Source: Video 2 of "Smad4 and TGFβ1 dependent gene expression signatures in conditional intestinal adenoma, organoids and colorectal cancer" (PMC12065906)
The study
The authors delete Apc, with or without Smad4, in mouse intestine, grow organoids in Matrigel from the resulting caecal adenomas, and test how the organoids respond to the ligand TGF-β1 and how this depends on Smad4.

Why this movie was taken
It is one of four live-imaging movies comparing Smad4 wild-type and Smad4 null adenoma organoids, each untreated or given TGF-β1. This one is the wild-type, treated condition: "wild-type" refers to Smad4, and the organoids still lack Apc (Apc Δ/Δ Smad4 +/+). Single panel, transmitted light, greyscale, no fluorescent marker; inverted microscope, 10× objective. The dose is not stated for the movie; the paper's standard dose is 390 pM. The methods give one image every 15 min over 6–18 h, with TGF-β treatment for 24 h; the exact start time after TGF-β1 addition is not stated. No clock or scale bar is visible in the frames supplied.

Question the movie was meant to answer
What happens, if anything, to the shape and integrity of a Smad4 wild-type adenoma organoid over time in TGF-β1?

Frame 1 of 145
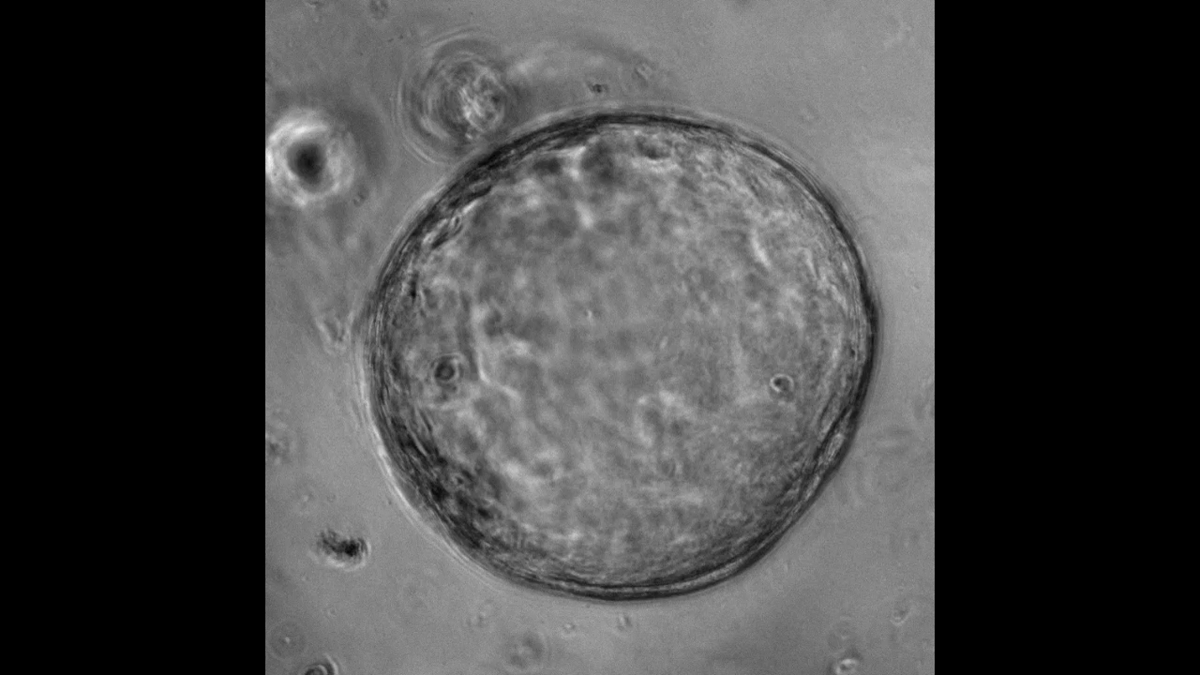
This adenoma organoid is a closed, fluid-filled cyst: a sheet of epithelial cells surrounds a lumen, with apical faces normally turned inward and basal faces against the Matrigel. Without Apc, β-catenin escapes degradation, so the cells keep a Wnt-driven progenitor programme and typically grow as round spheres rather than budding crypts. In comparable organoids, ion transport draws water into the lumen, and tight junctions hold the resulting pressure.

The experiment asks whether TGF-β1 can still restrain or damage this epithelium. The ligand activates its receptors, which phosphorylate Smad2/3; these join the retained Smad4 and enter the nucleus, where they can switch on growth-arrest and pro-apoptotic genes.

For now the epithelium looks intact and distended. Its outline is smooth, nearly circular and unbroken, and the wall is a narrow band seen edge-on, somewhat thicker along one flank, as expected if luminal pressure stretches the sheet. Mottled texture across the middle probably comes from cells above and below the focal plane, with perhaps some luminal material. The few small round bodies could be shed cells or debris, but I see no mass shedding or collapse. Because the time since TGF-β1 addition is unknown, signalling may already be under way without a visible change in shape.

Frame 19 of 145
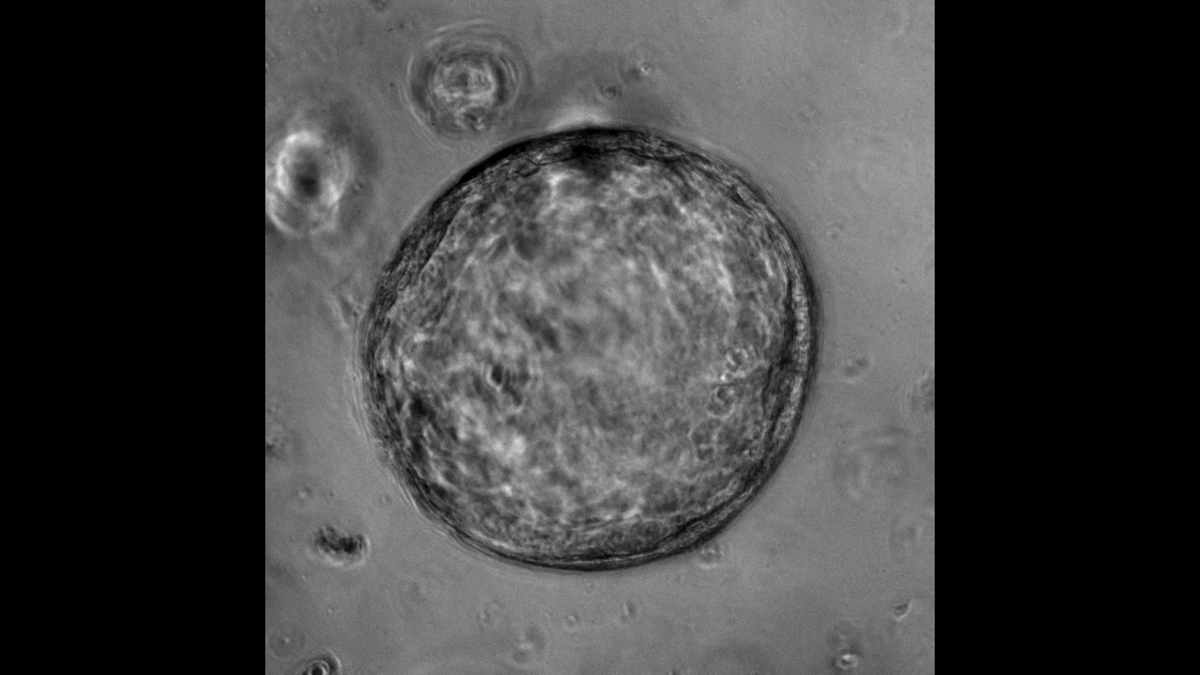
The organoid has lost luminal fluid in one abrupt, partial deflation. It held its size, or swelled slightly, up to frame 14, then shrank by frame 16, the next distinct image and so probably within 15 minutes, and has barely changed since. Its diameter is down roughly a tenth, which for a sphere means about a quarter of its volume. Nearby bodies in the gel stayed at similar spacing, so the epithelium itself retracted.

Growth arrest or cell loss alone would hardly shrink a cyst this fast. More probably, a junction gave way briefly, pressure vented, and the stretched sheet recoiled, perhaps helped by actomyosin. The wall is now thicker with a more cellular texture, as if cells regained height, and its closed, round outline suggests the leak resealed. I see no breach or expelled material; a bright area just outside one pole is probably an out-of-focus neighbour uncovered as the wall retracts, so the exit site is not located.

A few more rounded bodies cluster inside the opposite flank, possibly extruded cells. Cystic organoids can also deflate without TGF-β1, so this event alone does not implicate Smad4 signalling.

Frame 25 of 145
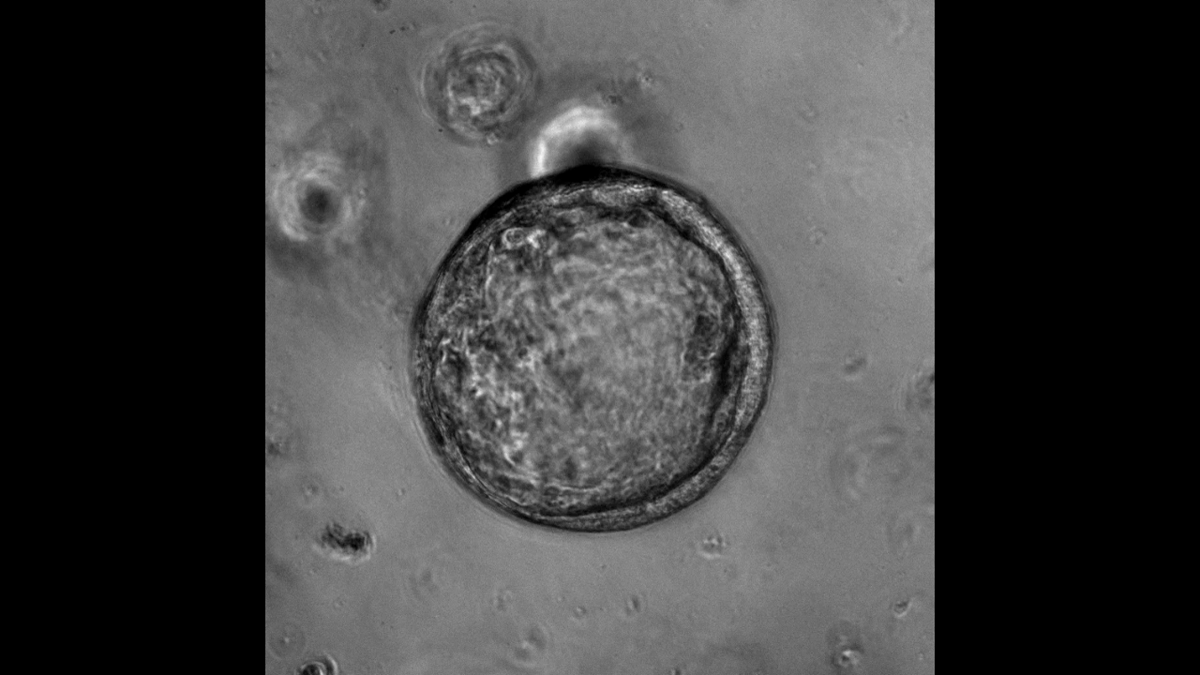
The organoid vents again, harder this time: its epithelium holds steady to frame 24, then by frame 25 its diameter is down about a fifth, which for a sphere is nearly half its volume. Frames 22-24 repeat one image, so this collapse fits within one acquisition interval, probably 15 minutes. That speed again points to a transient paracellular leak with elastic or actomyosin recoil.

The wall is clearly taller all round, most of all along the flank where the rounded bodies had gathered, roughly as expected if the same cells cover a third less surface. This thick flank is not the one that looked thickest while the cyst was distended, so that early thickness may have been wall seen obliquely. The sheet has relaxed rather than lost many cells, and its round outline argues against disintegration. Nearby bodies shift slightly toward it, as if the Matrigel relaxes inward. Luminal clumps look denser, perhaps shed cells crowded together.

Repeated venting could mean TGF-β1 is weakening junctions, but the untreated and Smad4-null cysts in the companion movies also deflate abruptly, so venting alone is not evidence for it.

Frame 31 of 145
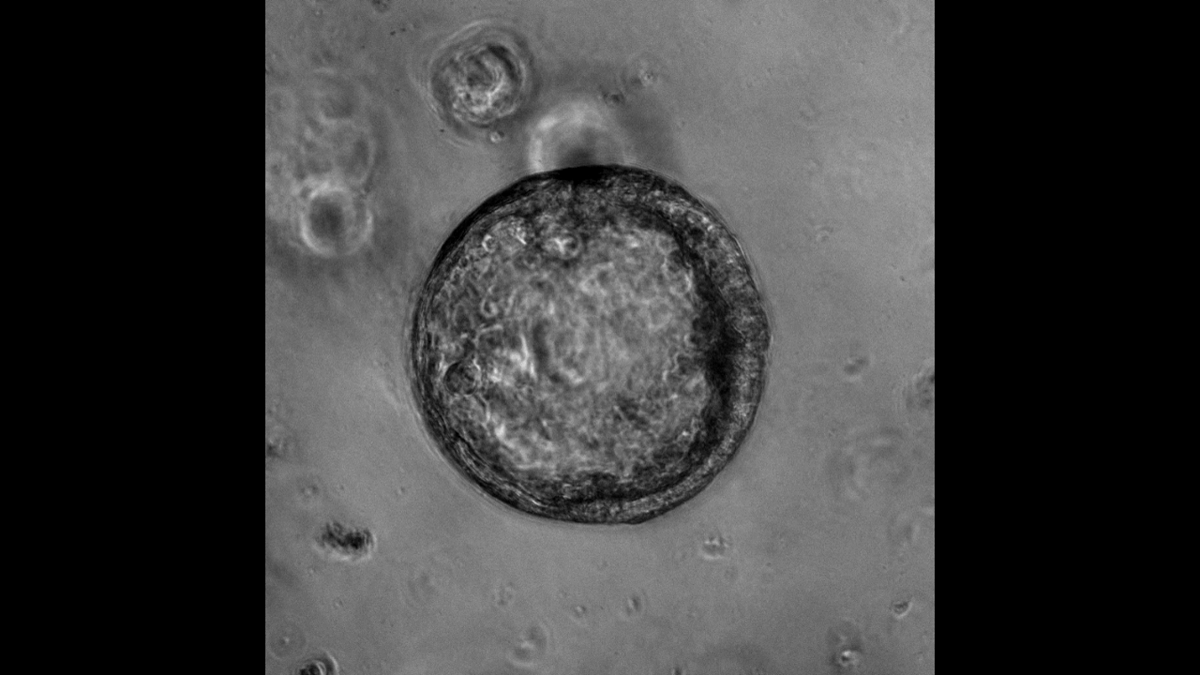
The epithelium is thickening inward while its outer size is nearly stable. No further abrupt deflation occurs: diameter falls only about 2%, roughly 6% of volume for a sphere, yet the wall on the thick flank widens by perhaps half and its luminal edge becomes darker and lumpier.

Passive recoil no longer explains this well, since a surface loss of only 4-5% could not make the cells that much taller all round. More probably, cells are drawing together on this flank through actomyosin contraction, or rounding and piling up at the apical face. The outer contour also turns slightly uneven there by frame 28, fitting uneven tension. Part of the apparent thickening could be a focus change or tilt, because neighbouring organoids also change sharpness by frame 31.

Refractile round bodies along the inner wall may be extruding or dying cells, but their fate is not resolved. The basal outline stays continuous, so TGF-β1 has not visibly broken the epithelium.

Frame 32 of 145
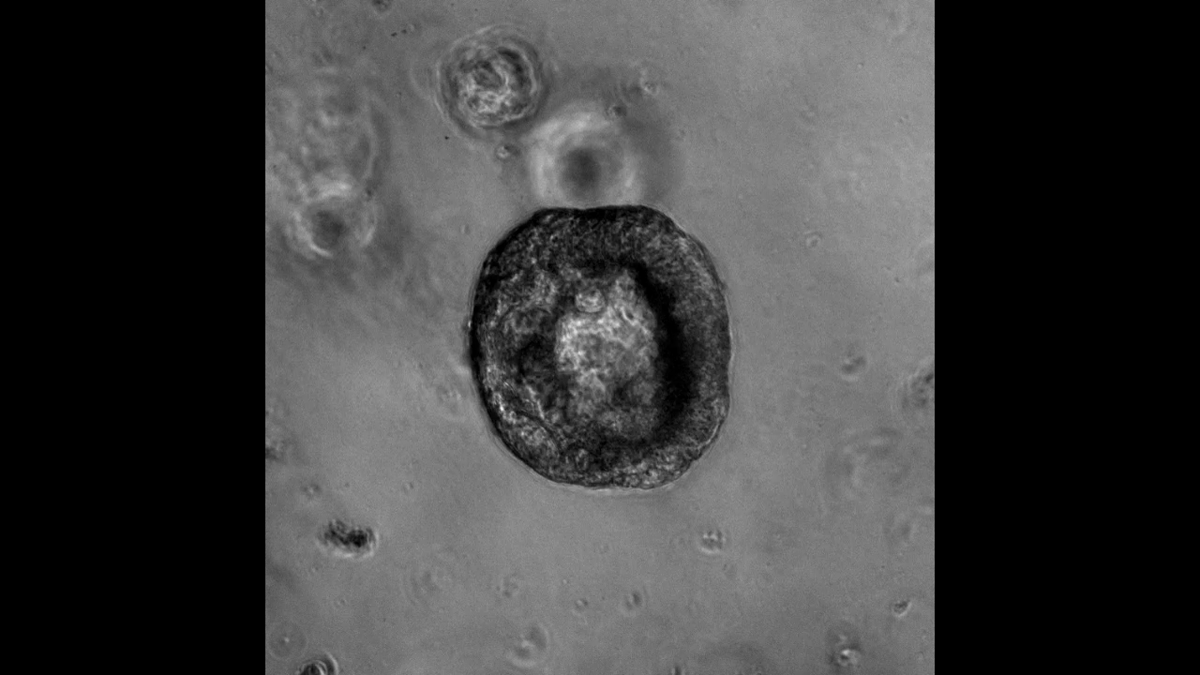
The epithelium collapses a third time, and harder than before. Between consecutive frames, probably one 15-minute interval, it loses about a quarter of its mean diameter, or more than half its volume. Growth arrest could not act this fast, so luminal fluid must have escaped, most probably through a junctional leak or small tear, with elastic recoil and perhaps actomyosin squeezing the sheet inward. I see no breach or expelled material, so the exit may lie out of focus.

The wall now fills much of the section around a small lumen. Covering roughly 40% less surface, the same cells would become much taller, so large-scale cell loss is not needed. Neighbouring bodies are drawn toward the organoid, suggesting that strained Matrigel recoils with it.

The outline has lost its roundness, flattening at one pole and denting along the thick flank, as expected once pressure no longer evens out wall tension. Successively larger collapses without visible reinflation suggest a weakening barrier or failing fluid secretion. TGF-β1 could contribute, but only the controls can show that.

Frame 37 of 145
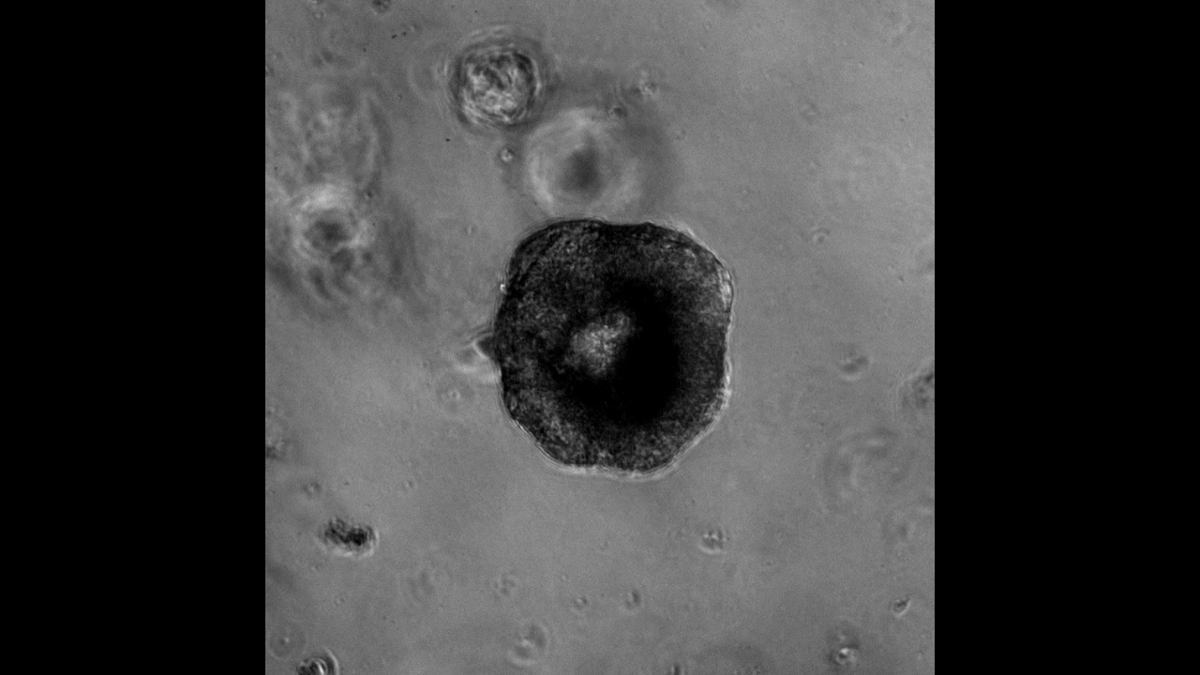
The organoid is turning from a cyst into a compact, thick-walled body as its epithelium closes around what remains of the lumen. Most of this retraction is over by frame 34; frames 34-36 repeat one image, and by frame 37 the outline has shrunk only slightly more. Overall, mean diameter falls about 9%, or roughly a quarter of the volume for a sphere, while the bright central area shrinks far more. Further fluid loss with continued recoil fits best, probably helped by actomyosin contraction. Darkening of the body fits taller, crowded cells scattering more light, and does not by itself indicate death.

The basal surface becomes angular and shallowly lobed, as if a sheet without pressure were buckling. A pointed tab appears on the thin-walled flank, probably a cell or matrix tether resisting retraction, though a leak or extruding cell is possible. The outline otherwise stays continuous, without mass shedding.

With little lumen left, further substantial shrinkage would more likely require cell loss or tissue compaction, making any TGF-β1-driven death easier to recognise.

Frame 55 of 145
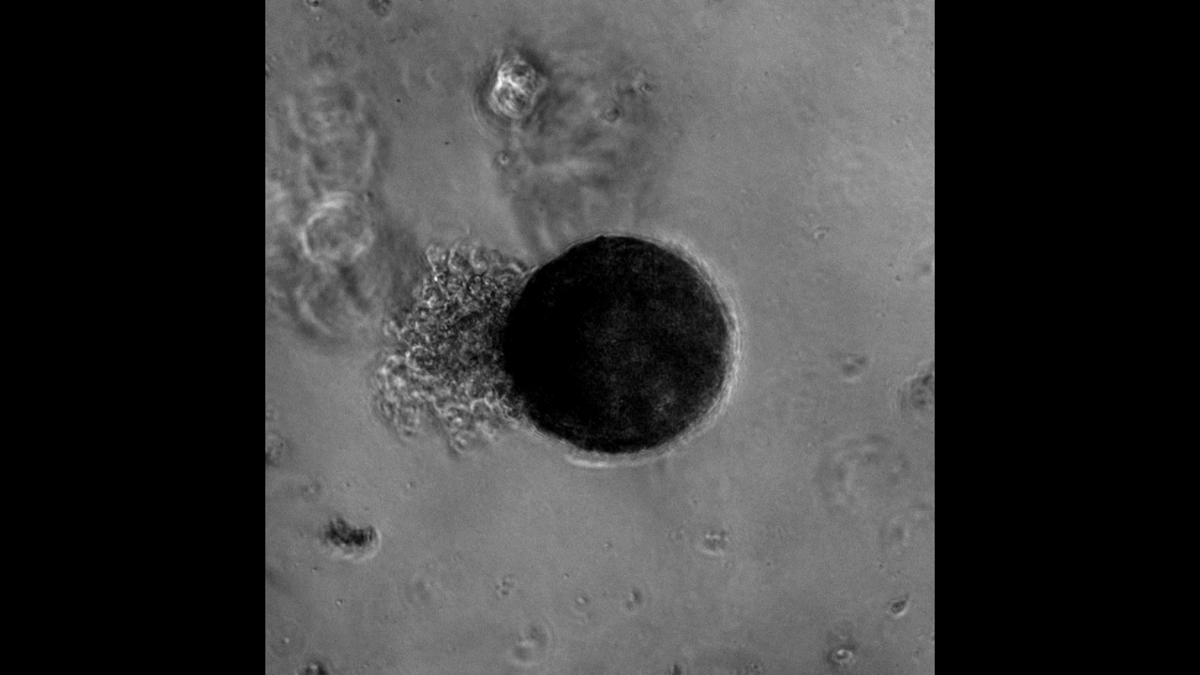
The epithelium has breached, and the organoid expels a large mass of loose, rounded cell-sized bodies into the gel. First it finishes compacting: the bright centre is gone by frame 38, the next distinct image after frame 37, and it rounds into a dense ball by frame 46. A few round bodies then sit along the thinner-walled flank, and between frames 49 and 50, probably within one 15-minute interval, the mass erupts there and keeps spreading to frame 55.

That is too fast for migration or division. Shed cells packed in the lumen were more probably squeezed out through a weak spot by a contracting wall, as the body shrinks slightly and its centre lightens. Many are probably dying, though no death marker confirms it. The remaining body stays round and smooth, so the failure is local.

The tab noted earlier lay on this flank and looks like a separate rounded body by frame 40, so an early leak or extruding cell now seems likelier than a tether. A neighbouring small cyst also contracts abruptly by frame 43, and the out-of-focus neighbour beyond the pole loses its ring by frame 46, suggesting a shared cause, TGF-β1 or culture stress.

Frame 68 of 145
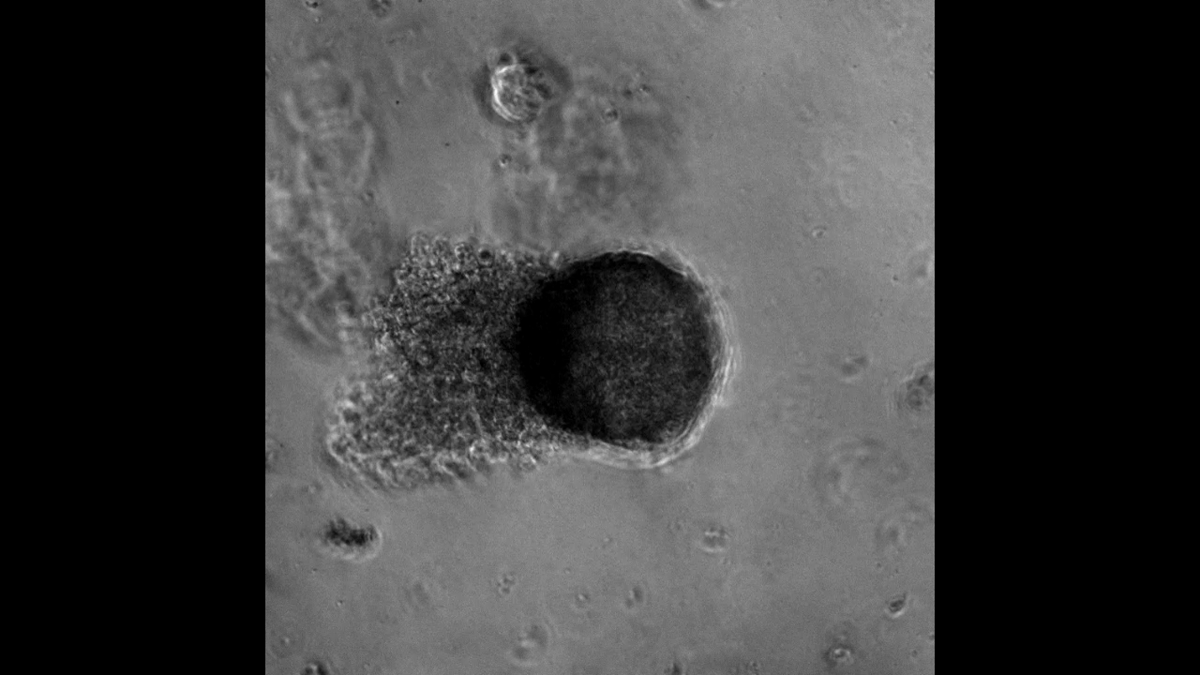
The organoid keeps emptying through the same breach, and its dense body now loses substance. Its diameter falls about 12%, roughly a third of its volume for a sphere, while the expelled mass nearly doubles in area. The mass spreads fastest by frame 57, then creeps outward, as expected once most pressure is spent and a slowly contracting wall pushes the rest out.

With the lumen already closed, fluid loss can hardly explain this shrinkage; cells leaving can. The body also becomes more transparent away from the breach, fitting fewer cells in the light path, and stays darkest beside it, where cells may crowd or overlap the mass. The ejected cells remain small and rounded without visible protrusions, which favours passive shedding over invasion. They may be apoptotic, but nothing here reports death.

On the intact side, a layered rim separates from the retreating body, perhaps basement membrane or gel left behind. A small neighbouring cyst loses its ring by frame 57, probably collapsing too, though focus could contribute; this again suggests a shared cause.

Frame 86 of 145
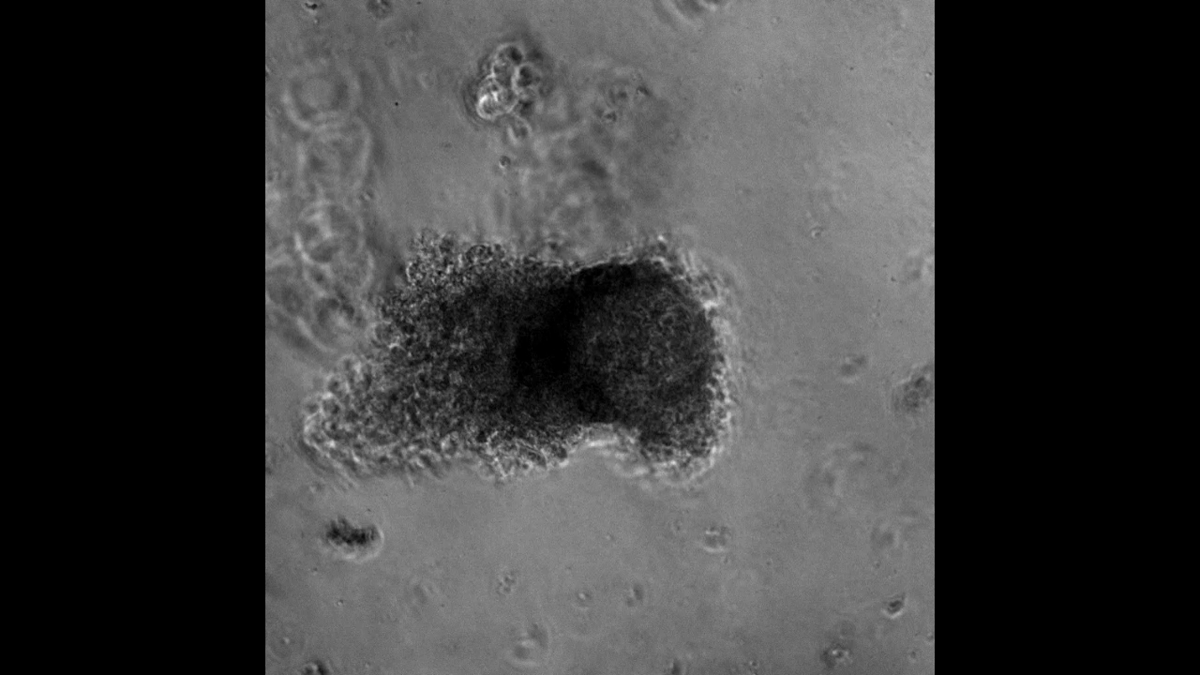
The organoid is now coming apart as a tissue, because its remaining body sheds cells on the side opposite the first breach as well. By frame 71 granular, cell-sized bodies appear between the dense body and the rim at one corner. By frame 77 they have spread along the far side, and by frame 86 the smooth contour has broken up over most of the far side. A notch opens between the core and the first mass, where few cells have been released and the core keeps some smooth edge. The earlier view of a local failure no longer holds.

Squeezing through one hole cannot explain release on several sides, so cells are probably losing cell-cell adhesion, through apoptosis, detachment or both. The freed cells stop roughly where the rim lay, which suggests that gel or basement membrane still confines them. They stay rounded, arguing against invasion or an overt mesenchymal change.

The first mass creeps outward and darkens, probably thickening as the core shrinks. The small neighbouring organoid also releases separate round bodies from about frame 70, strengthening the case for a shared cause. Smad4-dependent killing would fit, since TGF-β1 kills wild-type but not Smad4-null intestinal organoids elsewhere (PMC10427365), but small untreated organoids in the companion movies loosen too.

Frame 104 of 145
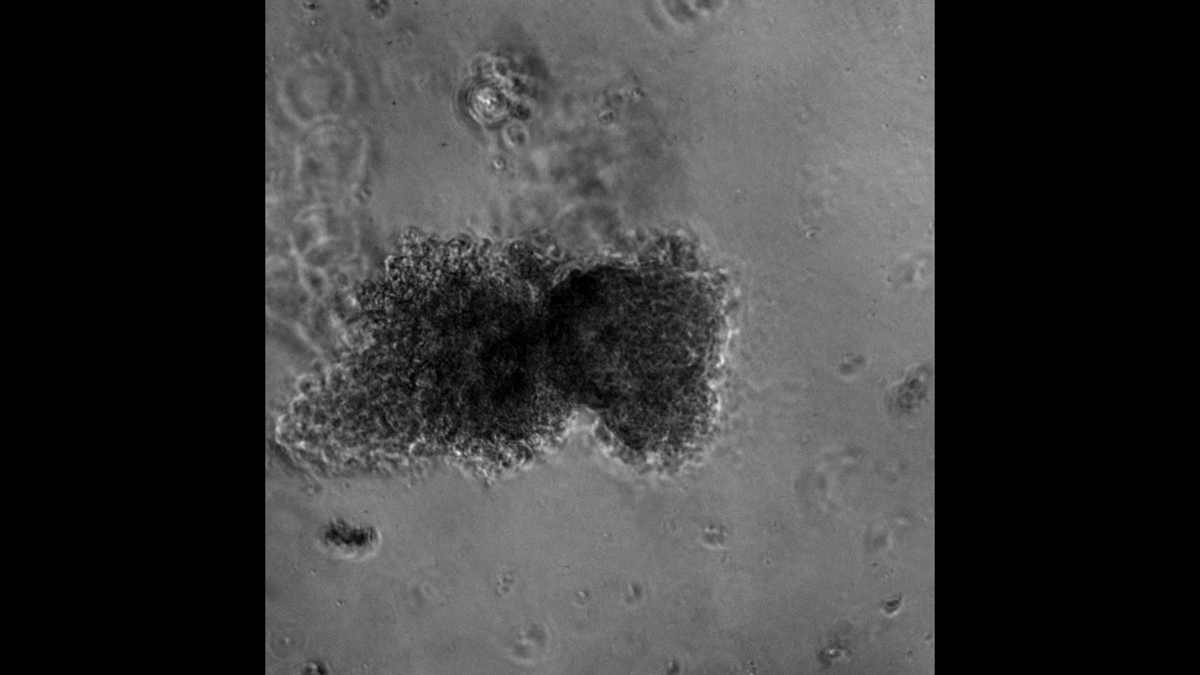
The organoid is now being consumed from its surface inward, and little coherent epithelium remains. Loose cells on the side opposite the breach build up into a thicker layer, while its outer limit barely moves, so the layer grows at the core's expense inside the gel space. The core's contour is still traceable there around frame 95, but by frame 104 it merges with the debris; the clearest smooth edge left is a shoulder beside the breach.

This slow, steady erosion, with no new burst, fits progressive loss of adhesion or death cell by cell rather than further pressure-driven expulsion. The core also shifts slightly toward the first mass, perhaps displaced by the accumulating cells.

The first mass still creeps outward, and the notch between it and the core deepens. The single dark zone at their junction becomes more diffuse, supporting overlap as part of its earlier darkness. Freed cells remain rounded, without visible protrusions, again favouring passive disintegration over invasion; apoptosis is plausible but unmarked.

